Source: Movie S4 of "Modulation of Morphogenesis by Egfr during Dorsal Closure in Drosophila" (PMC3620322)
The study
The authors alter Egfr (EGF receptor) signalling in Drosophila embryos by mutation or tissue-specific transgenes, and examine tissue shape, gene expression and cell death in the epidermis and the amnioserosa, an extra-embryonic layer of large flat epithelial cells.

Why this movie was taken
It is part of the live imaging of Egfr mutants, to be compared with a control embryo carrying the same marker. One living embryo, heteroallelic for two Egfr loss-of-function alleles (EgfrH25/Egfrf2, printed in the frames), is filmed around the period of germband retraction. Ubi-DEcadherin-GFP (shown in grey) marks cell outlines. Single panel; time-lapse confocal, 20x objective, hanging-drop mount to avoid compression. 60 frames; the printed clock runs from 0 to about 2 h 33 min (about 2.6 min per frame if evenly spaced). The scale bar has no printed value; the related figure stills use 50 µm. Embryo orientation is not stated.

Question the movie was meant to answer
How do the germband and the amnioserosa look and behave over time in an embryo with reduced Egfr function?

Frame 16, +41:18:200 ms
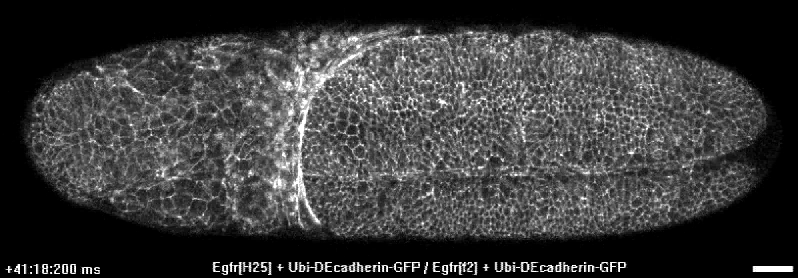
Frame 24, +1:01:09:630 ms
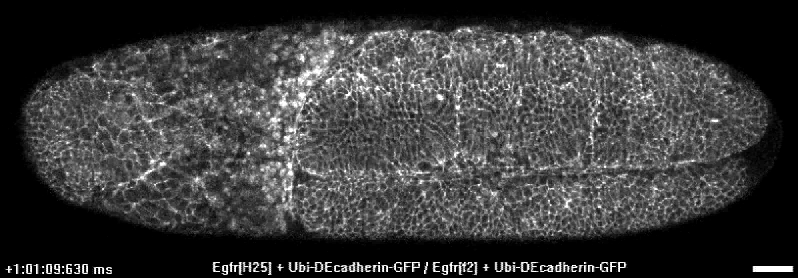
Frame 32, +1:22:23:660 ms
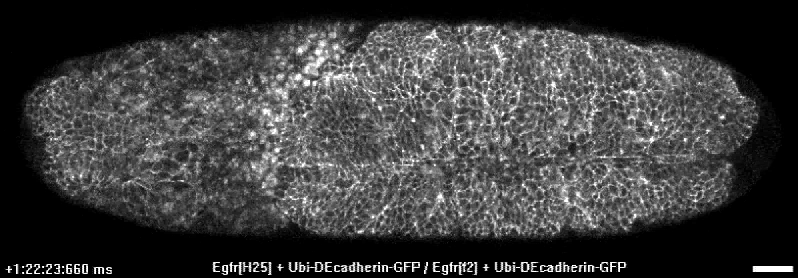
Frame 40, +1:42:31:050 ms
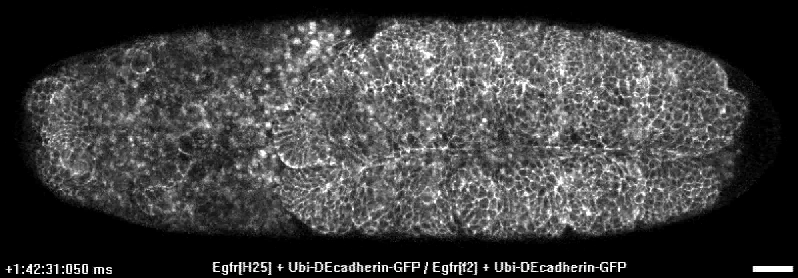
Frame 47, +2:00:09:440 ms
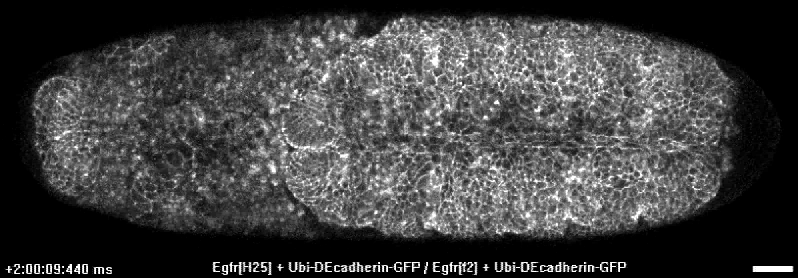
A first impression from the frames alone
Junction loss spreads as a one-way front from the amnioserosa into the head, but not into the touching germband. Frames show: readable DE-cadherin outlines first disappear at the head-side amnioserosa border (frames 14-16), then in the rear and middle head (about 19-29). By about frame 40 most of the head behind the tip lacks a network. The germband edge touches the same field of round bodies but keeps its junctions. Established: in other epithelia, dying cells trigger EGFR-ERK activity in their neighbours, which protects them from death. Inference: with weak Egfr this protection may fail, so one death licenses the next, and germband cells may have another survival input. A pre-set map of Egfr need, with the head simply failing later, would look similar.

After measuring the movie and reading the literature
Rear head skin fails first; collapse already described
In this one Egfr-mutant fly embryo the cell network at the back of the head disappears before that further forward, but no steady travelling front was shown, and a 2023 paper already describes and tests the spreading collapse of the head in such mutants.

What caused the head loss cannot be tested here: the movie has no death or ERK reporter, no ablation and no rescue of the amnioserosa. What can be seen, in one embryo, is that the head beside the dying amnioserosa loses its cell outlines before the head further forward.

In 30-pixel blocks of the head, 22 of 28 lose their network by my rule at the middle threshold, and onset follows position (rho -0.92; -0.89 and -0.63 at the other thresholds). Median onset is frame 17-19 at the rear, 27 next, and 34-39 in front. But the order comes mainly from the rear columns. Within the front part it disappears (rho -0.01, -0.43, 0.09, none significant), islands of outlined cells persist, and the head tip stays whole. 'Rear zone first, rest later' is supported; a steadily travelling front is not.

The amnioserosa seems to break first by eye, but my index gives no clear interval between it and the adjoining head. The germband edge beside the round bodies mostly keeps its outlines, yet later the germband loses them around its ventral midline, away from the head border (weak in the index).

The control test limits the measurement. The rule flags 9%, 31% or 64% of the control head, against 67%, 79% or 89% here. The control has no position order and no visible collapse. The other testable mutant, S3, repeats the early loss beside the amnioserosa but not a full order: 0 of 1. In S5 the head is already broken beside an intact amnioserosa, 1 of 1; its genotype is milder and onset was not filmed. This argues against dead amnioserosa being required.

The source paper mentions amnioserosa breakdown and 'precipitous' loss of head epidermis, without the order; its S4 stills end at 47.5 min. The nearest known work, Yoshida and Hayashi 2023, filmed Egfr mutants and saw the amnioserosa fail, then the whole head, while the thorax held. It showed that apoptosis is needed and that wounds spread in mutants, and discusses protective ERK activity around dying cells. The first reader's idea is therefore largely published, with better tests.

What is left is a small descriptive point: the rear dorsal head failed first in this embryo. I favour regional Egfr need with some local spread (about 65%, inference) over a purely pre-set map (about 25%), but S4 alone cannot decide. A trigger from dead amnioserosa stands at about 10%. Keeping the amnioserosa alive in Egfr mutants and filming the head would test it.

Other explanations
(1) Pure pre-set map, no spread: about 25%. FOR: spared tip and germband edge, separate midline loss, no robust order in the front head. AGAINST: published spread from laser wounds in Egfr mutants, in another region.
(2) Dead AS sets or triggers the head loss: about 10% (can overlap with the best reading). FOR: AS bodies seen by frames 8-12, and the adjoining head goes first in S4 and S3. AGAINST: the index gives no AS-before-head interval; S5 has a broken head beside an intact AS in 1 of 1 such movie, with the limits that its genotype is milder, its AS has fewer cells and onset was not filmed; published starts include ocular segment, stomodeum and salivary gland.
(3) Extruded bodies drift over an intact network: about 5%. FOR: bodies are bright, and projection cannot exclude masking. AGAINST: dim areas with few bodies also lack outlines by frames 54-60.
(4) Focus, bleaching or index drift as the whole cause: below 5%. FOR: the index also drops in control S2. AGAINST: germband outlines stay readable in the same S4 frames, and S4 loss is plain by eye.

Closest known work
PMC10108703 (Yoshida & Hayashi 2023), opened: abstract, Results and parts of Discussion. SAME: live Egfr-mutant embryos; AS loses continuity first, about 30 min before the head; the whole head collapses in the next 60 min; thoracic ectoderm stays epithelial; extrusion cascade; spread from wounds; protective ERK activity around dying cells discussed (Valon 2021, cited there, not opened). It cites this source paper for AS loss. DIFFERS: Par6-GFP, ventral and lateral views; spread is described from head backwards along the ventral body wall; starts are linked to folding and detachment from the vitelline membrane. LEFT AS NEW: only that the rear dorsal head, next to the AS, fails before the rest, in one embryo.
PMC6231689 (Crossman 2018), opened by search words: Egfr signalling keeps hid off in the epidermis; fits a map of Egfr need; no head front in the passages read.
PMC3620322, source paper, opened.
PMC11472926, abstract opening only, not opened: reduced EGFR signalling with clustered apoptosis in pupal epidermis.

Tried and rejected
First script failed on a library argument. A ridge-only index was dominated by bright AS fibres. A front speed of about 12 px/frame was computed and dropped, because order fails within the front head. Patch contiguity gave small edge patches ahead of the main loss and cannot separate spread from a map. My first report said the order survives all thresholds and that S3 repeats it: both were too strong. Blocks without the rear columns, and S3 onset maps, do not support them. Index threshold 0.46 is not specific, flagging 64% of the control head. S2 and S3 were measured in fixed windows without tissue tracking.

